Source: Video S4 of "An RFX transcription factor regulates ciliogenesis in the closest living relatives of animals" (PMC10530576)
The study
The authors use CRISPR editing to put early stop codons in RFX and foxJ1 genes of the choanoflagellate Salpingoeca rosetta, and test what these genes do in cell growth, cilia and gene expression. Each cell normally has one apical cilium surrounded by a collar of microvilli. The cells are slow swimmers, co-cultured with prey bacteria (Echinicola pacifica).

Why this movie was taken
It is the second example of a cRFXaPTS-1 mutant cell (cRFXa cut to 24 amino acids) in a cilium regrowth assay; wild-type cells were filmed in the same way. Cilia were removed with 10% glycerol at −20°C for 7 min, and the cells were stuck to a poly-D-lysine-coated dish. Live DIC imaging, 100× objective, greyscale, no fluorescent marker, single panel. Z-stacks were taken every 30 s for 60 min; how they were reduced to this single view is not stated. The clock is mm:ss and reads 00:00 in both the first and last frames, probably because it wraps at 60 min. Scale bar 5 µm.

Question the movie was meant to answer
What happens at the apical end of a cRFXa mutant cell during the hour after its cilium is removed, and does it regrow a cilium?

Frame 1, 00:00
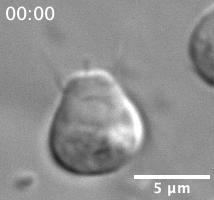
This is a single *Salpingoeca rosetta* cell, pear-shaped and about 7 µm long, with its narrow apical pole facing away from the broad, granular base. Normally one cilium grows from a basal body at the centre of that pole, surrounded by a collar of actin-filled microvilli. Its beat drives water past the collar, which traps bacteria for the cell to engulf, and propels swimming cells. Known work on other cilia shows that a lost axoneme is rebuilt at its tip by intraflagellar transport, from stored parts and newly made ones. In animals, RFX factors switch on many ciliary genes, so this cell, with cRFXa cut to 24 amino acids, tests whether a choanoflagellate needs that factor to rebuild.

The cell now appears deciliated but otherwise whole: its outline is smooth and unbroken, and no long shaft leaves the apex. Only a faint nub, roughly half a micron long, stands at the middle of the apical membrane. It could be a remnant of the cilium, the start of regrowth or a microvillus tip, and DIC alone cannot decide. Faint lines splaying from the apical shoulders, clearest on one side, are probably collar microvilli that survived the glycerol. The nub's length over the next hour is the readout.

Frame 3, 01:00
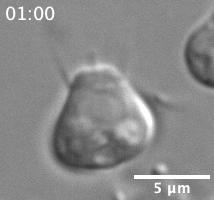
The cell has survived deciliation and is active inside, but it shows no measurable cilium growth in this first minute. The nub persists at the centre of the apical membrane at about 0.7 µm, which makes a passing particle unlikely. Even in *Chlamydomonas*, early regrowth adds only a few tenths of a micron per minute, so one flat minute says nothing yet about the loss of cRFXa.

In the basal half, rounded bodies become more distinct and shift relative to one another, probably food vacuoles and other vesicles moving through the cytoplasm, though a change in focal plane could contribute. The smooth, rounded zone above them is probably the nucleus. The line at one apical shoulder keeps its place, which supports a surviving collar microvillus.

A tapering filament about 2 µm long now lies against the opposite flank, well below the apex. It could be a cell protrusion or drifting material, but its position argues against a regrowing cilium.

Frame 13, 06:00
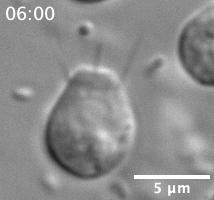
The mutant cell is regrowing its cilium. The nub at the centre of the apical membrane has lengthened in every minute or so, from about 0.7 µm to 1 µm by 02:30 and about 1.5 µm now, while keeping its base in place. Such steady growth from the ciliary site, thicker than the collar lines, makes a static remnant or a microvillus tip unlikely. The rate is roughly 0.15 µm per minute, probably reflecting tubulin added at the axoneme tip by intraflagellar transport. So truncating cRFXa does not block the start of regrowth, perhaps because stored or still-expressed parts suffice; whether it slows regrowth needs the wild-type films.

Fine lines now flank the shaft from both shoulders, supporting surviving collar microvilli. The cell body has narrowed and lengthened as one bulging flank flattened, either by cortical reshaping or by the cell rolling on the dish. The flank filament was gone by 02:00, so it was probably drifting material.

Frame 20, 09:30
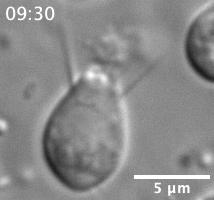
The mutant cell carries a vacuole to its apex and probably empties it there, while its first cilium collapses. A bright rounded body lies toward the basal flank at 06:00, moves up beside the nucleus by 06:30 and reaches the subapical cytoplasm at 07:00, where a coarse granular mass remains until 09:00. At 09:30 that zone is clearer, the apical membrane is knobbly, and convoluted material lies just outside it between the collar lines. *S. rosetta* is known to move food-vacuole contents to the inside base of the collar and expel them there [PMC4012994], so egestion fits this order of events better than a passing clump of bacteria.

The shaft stays near 1.5 µm until 07:30 and is about 1.7 µm at 08:00, so the early growth was not sustained. At 08:30 it leans from the same base and thickens into a rod about 1.8 µm long. By 09:00 only a round body about 0.7 µm wide sits near the apical shoulder, and at 09:30 no shaft is visible. The cilium probably folded or was drawn into the membrane, although a bacterium or emerging vacuole contents could account for the round body.

The cell lengthens from about 7.3 to 8 µm, by cortical remodelling or tilting. The lines on both shoulders, probably collar microvilli, are clearer, and one splays farther outward.

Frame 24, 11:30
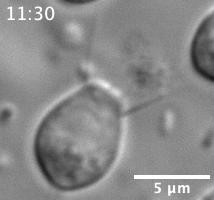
The material probably egested at 09:30 stays caught in the collar while the cell pivots on the dish. Both collar lines swing about 20° in the same direction between 09:30 and 11:30, mostly after 10:00, so the whole body is rotating rather than the collar splaying. A speckled patch nearly 2 µm across turns with it, staying about 2–2.5 µm beyond the apex and between the collar lines. Loose debris held among microvilli fits this best.

A beating cilium does not explain the patch: the apical membrane below it is smooth and shaft-free from 10:00, and the last visible shaft, 1.8 µm long, was too short to span it. In feeding *S. rosetta*, the current carries egested material away [PMC4012994], so its lingering suggests little ciliary flow here. Imperfect adhesion or flow in the dish could turn the cell without any ciliary force.

The apical knobs and the granular subapical mass are gone by 10:00, which supports discharge of a vacuole. The cleared cytoplasm leaves a faint arc around the smooth zone, supporting its identity as the nucleus, while other vesicles keep rearranging toward the base. The small body at one collar shoulder at 11:30 may be a bacterium, but capture is not shown.

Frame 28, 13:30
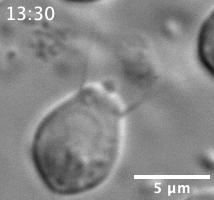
The mutant cell shows no cilium in this interval, and the speckled material remains trapped between its collar lines. The patch stays about 2 µm beyond the apex, changing texture every 30 s, as a loose clump jostling among microvilli would; no shaft links it to the smooth apical membrane. A similar patch appears outside the collar at 13:30, so either some material has escaped or drifting bacteria form clumps that look the same. The origin of the patch by egestion therefore rests on the events of 06:00–10:00, not on its texture.

The pivot has largely stopped. One collar line swings roughly 10–15° toward the cell's axis and curves, while the opposite line hardly moves. This suggests bending of a flexible microvillus, perhaps by local flow, although another microvillus may have come into focus.

The body at the collar shoulder was gone by 12:00, so it was not captured there. Another, about 0.6 µm across, rests on mid-apex from 13:00; it could be a bacterium, leftover egested material or a short outgrowth at the ciliary site. The arc around the probable nucleus is clearer, with vesicles still clustered beneath it.

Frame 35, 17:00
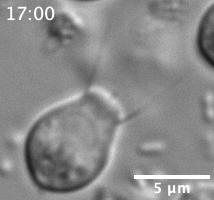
The mutant cell's collar loses its speckled material, and the apex beneath is bare. The patch stays about 2–2.5 µm beyond the apex until 16:00, then looser patches lie about 4.5 µm away at 16:30 and nearly 7 µm away at 17:00. If these are one object it is drifting off, as egested debris or clumped bacteria would once the collar no longer held it. Having stayed for over six minutes, it was not being cleared by a strong ciliary current. The apical membrane is a smooth arc with no shaft in focus, so no cilium has replaced the one lost around 09:00, unless a short one is tilted out of view.

The mid-apical body was gone by 14:00, so it was a passing particle or a short-lived outgrowth. The cell body pivots on its apex, most clearly after 16:30. One collar line shortens while the other shoulder shows two diverging lines, probably different microvilli entering focus as the cell tilts. Basal vesicles keep rearranging below the probable nucleus, so the cell appears alive.

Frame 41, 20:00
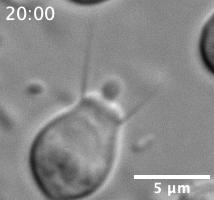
The mutant cell starts another outgrowth at the ciliary site, but it swells into a round body instead of lengthening. A small nub at mid-apex is visible from 17:30 and becomes a slanted stub about 0.7 µm long by 19:00. A blurred rod lies there at 19:30, and a round body about 1.2 µm wide at 20:00, over a slight dip in the membrane. This repeats the order seen from 08:00 to 09:00, shaft, thick rod, then round body, which favours a cilium curling or being drawn in over a bacterium that happened to land on the same spot; a bacterium seen end-on is still possible. No engulfment is visible.

The collar survived deciliation as a set of long microvilli, which the tilting cell now brings into focus. A straight, thin line runs about 5 µm from each shoulder once the debris clears. The far-shoulder line jumps from about 1.5 µm to over 4 µm visible within 30 s at 17:30, then shows only about 3 µm at 20:00, so focus and orientation set its apparent length, not actin growth. These lines rise from the rim rather than the apical centre, so neither is likely to be the cilium.

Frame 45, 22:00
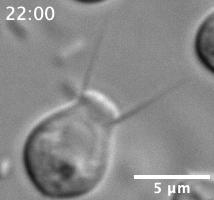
The round body at the mutant's apex settles onto the membrane and disappears, leaving no regrowing cilium in focus. It is about 1.2 µm wide at 20:00, lies against the membrane as a dome at 20:30, shrinks to a low bump at 21:00 and is gone by 21:30, when the apical membrane is a smooth arc. Because a stub stood at this site at 19:00, a cilium drawn back into the cell is the likeliest reading. In *Naegleria*, flagella fold onto the cell and fuse with its membrane, leaving a small bulge [PMC11772885], which is the kind of trace seen here. A retracting bleb or uptake of a bacterium is also possible, as a faint curved outline lies just beneath the membrane at 21:00, but no enclosing cup is seen.

Both collar lines turn about 10° the same way, so the cell is still rolling, and the far line again shows more than 5 µm of its length as it returns to focus. From 20:30 a rod about 1 µm long stays outside the near shoulder, perhaps a bacterium held at the collar base, where choanoflagellates are known to engulf prey. A dark body about 1 µm wide stands out among the basal vesicles by 22:00, probably a food vacuole; nothing links it to the apical body.

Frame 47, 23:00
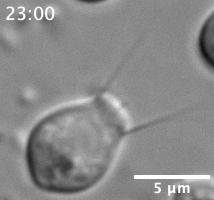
The mutant cell is still rolling on the dish and shows no regrowing cilium at its apex. The apical pole swings sideways while the base stays nearly in place, as expected for a cell stuck mainly by its basal end. The near collar line turns about 20° in one minute and the far line only about 10°, both in the same direction. That uneven turn probably combines whole-cell rotation with bending of the microvilli, or with different microvilli entering focus. Either bacterial contact or local flow could push the cell, so the motion is not evidence of ciliary beating.

The apical membrane stays shaft-free. It flattens slightly and looks faintly uneven by 23:00, too little to call a new stub.

The rod outside the near shoulder blurs by 22:30, but a dark smudge remains at the same place at 23:00, so a bacterium may still be attached there out of focus; no uptake is visible. Two small bodies beside that collar line at 22:30 are gone 30 s later, probably passing bacteria. The dark basal body persists, which fits a food vacuole.

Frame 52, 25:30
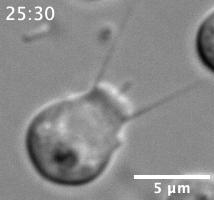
The mutant cell again shows a stub at the ciliary site, the best evidence of outgrowth since the first shaft was lost from view. A barely raised point at mid-apex at 23:30 becomes a distinct slanted stub by 24:30 and is about 0.7–0.8 µm long at 25:30. It stays midway between the collar lines even as both swing about 15–20° together between 24:30 and 25:00, so it is probably attached. The faint unevenness at 23:00 may thus have been its start. Renewed axoneme assembly is plausible, but a short cilium tilting into focus or a membrane protrusion is not excluded.

The basal end loses its flattened corner as the cell turns, and the apical neck becomes more defined, by cortical reshaping or a changed view. A small bump appears on the flank below the near shoulder at 25:00 and persists, perhaps a bleb or an adhering bacterium; uptake is not shown. The dark basal body changes from compact to partly ring-like, suggesting clustered food vacuoles.

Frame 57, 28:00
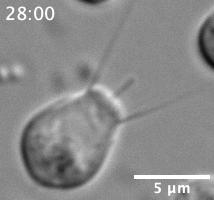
The mutant cell is very probably extending a cilium again. The stub stays at mid-apex between the collar lines and lengthens from about 0.8 µm to 1.2 µm by 26:30, changes little until 27:30, and reaches about 1.6 µm at 28:00. It is straight, thicker than the collar lines and nearly perpendicular to the membrane, with no visible beating. These features favour axoneme assembly over a bleb or passing bacterium. The apparent 0.3 µm per minute is plausible for regrowth, but the jumps between frames suggest that changing focus contributes. It has only regained about the length reached by 08:00, yet the apex was bare and in focus at 21:30–22:30, so new assembly is likelier than an old short cilium coming back into view.

The flank bump was gone by 26:00, so it did not persist as I suggested; a brief bulge at 27:00 also vanished.

The dark basal body resolves into several rounded bodies that keep rearranging, which supports a cluster of food vacuoles. Faint curved lines beneath the apex at 28:00 may be Golgi, known to lie there in choanoflagellates.

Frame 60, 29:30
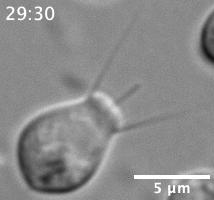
The mutant cell is extending its cilium. The shaft at mid-apex stays near 1.7 µm until 28:30, then reaches about 1.8 µm at 29:00 and 2 µm at 29:30. That slightly exceeds the 1.8 µm reached before the first collapse, as expected of new axoneme assembly rather than an old short cilium returning to focus. The rate, about 0.2–0.3 µm per minute, is close to measurement error over so short an interval. The shaft stays straight, with no sign of beating.

The cell turns only slightly, while its flank below one shoulder becomes concave, setting off a clearer apical neck. Cortical actin could be reshaping it, though a changed view could contribute.

The dark vacuole cluster spreads toward the base as separate bodies, consistent with vesicle transport. The curved lines beneath the apex change form and place every 30 s, so my Golgi suggestion is less secure. A blurred elongated body beside one shoulder at 29:30 is probably a bacterium, and it lies where one was seen earlier; attachment is not shown.

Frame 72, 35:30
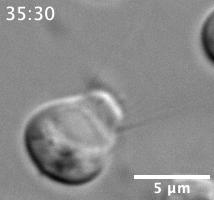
The mutant's cilium grows to about 2.4 µm, then swings over and is lost within about two minutes. The shaft reaches about 2.3 µm by 30:30 and 2.4 µm by 31:30, still straight, so growth slows before the loss. At 32:00 it has swung from mid-apex until it is nearly parallel to one collar line, and by 32:30 the two meet as a wedge. No standing shaft is in focus at 33:30. The straight-then-leaning sequence repeats 06:00–09:00, so outgrowth seems to end in bending and collapse rather than in a stable cilium, although the cell tilts at the same time and could hide part of it. At 34:30 a dark curve arches from the collar base over the apex, perhaps a bent cilium or a microvillus. By 35:00 only a thin dark edge follows the whole apical membrane, which a rim out of focus would also give, so a curled cilium cannot be claimed. One stack every 30 s cannot show whether it beats.

The cell becomes rounder and its apex bulges as one collar line leaves focus, which suggests tilting, perhaps with cortical relaxation. The smooth oval now has a clear border, strengthening its identity as the nucleus, with the vacuoles still clustered basally. A body on the other collar line at 31:30 is gone by 32:30, so if it was a bacterium, it was not retained there.

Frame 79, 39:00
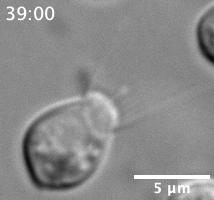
The mutant cell may be bearing a short cilium, though its shaft is not resolved. A small spot near mid-apex, between the collar lines, persists from 36:00 and moves from about 0.6 µm to 1 µm off the membrane by 39:00. It could be the tip of a stub extending or tilting into view, or an attached particle.

A blurred, tapering body nearly 2 µm long is hinged at one shoulder, standing upright at 36:30, nearly lying along the flank at 38:30 and upright again at 39:00. It lies where a blurred body came and went at 20:30–24:00 and 28:00–31:00, so it is probably one tethered bacterium, or out-of-focus microvilli, rather than a cilium, which would root at mid-apex. A thin collar microvillus rises from that same shoulder between 37:00 and 38:30, then leaves focus.

The cell lengthens and regains a basal corner, reversing its earlier rounding, by tilting or cortical reshaping. The nuclear border fades while vacuoles rearrange. A clear rounded area beneath the apex at 39:00 could be a vacuole, but uptake is not shown.

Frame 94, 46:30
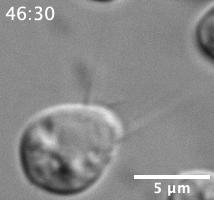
The mutant cell is regrowing its cilium again. The apical spot seen at 39:00 moves outward from about 1.1 µm to 1.8 µm by 41:30, when a thin line joins it to mid-apex, and 2.4 µm by 43:00. It is therefore probably the tip of a shaft, not a loose particle. At 44:00 a thicker shaft reaches about 2.8 µm, the longest so far. The rate, near 0.3 µm per minute, suits axoneme assembly, although tilting may add to it.

By 45:00 the shaft is broken up and angled, and at 46:30 only a line about 1.2 µm long lies low over the apex. Bending, beating or lost focus could explain this, so shortening is not shown.

The tapering body at the shoulder keeps swinging and ends on a thin stalk, favouring a bacterium tethered to a microvillus or an out-of-focus collar. The cell loses its basal corner, then rounds up its apex after 45:00, by cortical relaxation or rolling. Vesicles now also gather beside the nucleus, while the clear subapical area has faded.

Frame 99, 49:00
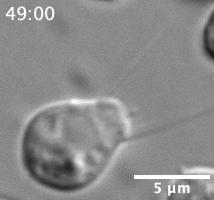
The mutant cell rebuilds a defined apical neck, but its regrowing cilium is not in focus. From 47:00 the rounded apex squares off, one flank straightens then turns concave, and by 48:00 a blunt apical face stands between two shoulders. Cortical actin tension could produce this, reversing the rounding after 45:00, but the cell is also rolling: one collar line swings about 10° and sharpens into a straight microvillus more than 5 µm long, so focus rather than growth lengthens it. The low line at 46:30 fades by 47:30, and only a tiny speck lies off the apex at 49:00. The 2.8 µm shaft may be tilted away, bent or shortened; these frames cannot separate those outcomes.

The tapering body still swings, but its stalk is no longer clear, and it now lies beside the flank, well behind the new shoulder. That weakens my suggestion of a collar tether; a bacterium attached to the cell body is likelier.

The nucleus regains a visible apical border, while vacuoles stay clustered basally.

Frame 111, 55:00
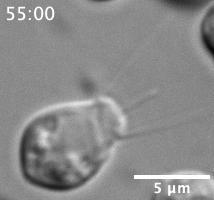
The mutant cell is extending its cilium, in the steadiest growth of this movie. The speck off the apex at 49:00 was probably the tip of a short shaft rather than loose debris. It moves out from about 0.5 µm to 1 µm by 51:00, 1.7 µm by 53:00 and 2.5 µm at 55:00, with a line joining it to the apical face from 52:00. The collar line turns only about 5°, so tilting is unlikely to explain most of the gain. The rate, roughly 0.35 µm per minute, fits axoneme assembly by intraflagellar transport. The shaft stays straight between the collar lines, with no sign of beating.

Since about 2.8 µm was visible at 44:00, the earlier shaft probably shortened or was lost before this outgrowth, although it was not seen to do so. Repeated outgrowth suggests that the mutant can start assembly but may not keep its cilium; only the wild-type films can tie this to cRFXa.

The attached body stays beside the neck, and vacuoles rearrange around the nucleus. Bodies pass near the collar without visible capture.

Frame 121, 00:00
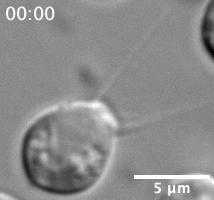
The mutant cilium extends a little further, then collapses at the apex far faster than it grew. The shaft stays straight and reaches slightly more than 3 µm by 57:30, the longest in the movie. By 58:30 a thick wedge about 1.8 µm long replaces it, at 59:00 a compact lump and at 59:30 a short stub about 1 µm long remain, and in the last frame (60 min) only a smooth, bright apical face is left. Losing 3 µm in about two minutes is probably too fast for tubulin loss from the tip alone. Folding or whole retraction of the shaft fits better, as in the earlier losses and as described in *Naegleria*, where flagella are drawn into the cell whole [PMC11772885]; a membrane flap, a landing bacterium or tilting could also hide it.

The neck disappears and the cell rounds up in the final minute, by cortical relaxation or rolling, while both long collar microvilli persist.

Over the hour, this cRFXa mutant repeatedly starts a cilium and extends it to at most about 3 µm, but apparently does not keep it standing. In the two wild-type films the cilium passes about 5 µm within 25 minutes. One of them also loses sight of its shaft, near 34 minutes, and regrows it, so a collapse alone is not specific to the mutant.

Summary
In *S. rosetta*, a cilium grows from the apical basal body inside a collar of actin-filled microvilli. In other cilia, intraflagellar transport builds the axoneme at its tip, and animal RFX factors control many ciliary genes. This cRFXa mutant survived deciliation with at least some long collar microvilli. A 0.7 µm nub grew to about 1.7 µm by 08:00, leaned, thickened and was gone by 09:30. Meanwhile a vacuole moved from the base to the apex (06:00–07:00) and probably emptied into the collar at 09:30. Its speckled contents lingered there until about 16:00, as expected with little ciliary flow. A stub from 17:30 swelled into a rounded body and vanished by 21:30. Another grew from 23:30 to 2.4 µm by 31:30, swung onto a collar line and was lost by 33:30. A fourth reached about 2.8 µm at 44:00 and broke up or left focus. The last, from 49:00, passed 3 µm by 57:30, became a wedge and a lump, and was gone at the final 00:00 (60 min). The cell rolled and kept rearranging its vesicles throughout.

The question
Partly answered. The mutant can start a cilium: shafts rise from mid-apex at 00:00–08:00, 23:30–31:30, 39:00–44:00 and 49:00–57:30, with a brief stub at 17:30–19:00. They grow at roughly 0.15–0.35 µm per minute, but none visibly passes about 3.3 µm or stays standing, and the last frame shows a bare apex. In the two wild-type films, early growth is similarly fast (roughly 0.2–0.3 µm per minute), but it continues, passing about 5 µm by 16 and 24 minutes, and bacteria then pile onto the collar. The other mutant cell makes only brief apical bodies for 30 minutes, grows to about 4 µm by 41:00, collapses, and regrows to a bending cilium of about 5 µm by the end. So the mutants seem slower because outgrowths fail and restart, rather than because each extends slowly. One wild-type cell also loses sight of its shaft near 34 minutes and regrows it, so collapse is not unique to the mutant. Two cells per genotype without a ciliary marker, and with tilting and focus changes, cannot prove that losing cRFXa causes the failures.

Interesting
1. The outgrowths end alike: a straight shaft leans, thickens into a rod or wedge, then becomes a lump or is lost from view within about two minutes (08:00–09:30, 19:00–21:30, 31:30–33:30, 57:30–60:00). This suggests folding or whole-axoneme retraction, as *Naegleria* does when it internalizes flagella [PMC11772885], perhaps from an unstable axoneme or weak anchoring. Moderately sure. Film labelled tubulin and ciliary membrane in three dimensions at 1–2 s intervals, and count collapses in many wild-type and mutant cells.

2. A vacuole reaches the apex and seems to discharge there as the first cilium disappears (06:00–09:30). *S. rosetta* is known to egest vacuole contents inside the collar [PMC4012994]. Egestion is fairly secure; a link to ciliary collapse, for example through membrane added beside the basal body, is a guess. Feed fluorescent bacteria, label membrane, and ask whether discharge and ciliary loss coincide more often than chance.

3. The cell body or apex rounds up around three losses (32:30–35:30, 45:00–46:30 and the final minute), but it lengthens at the first. Cortical actomyosin could contribute, or rolling could produce both. Low confidence, since shape and focus change together. Image LifeAct with a tubulin marker, and test whether inhibiting myosin II prolongs the shaft.

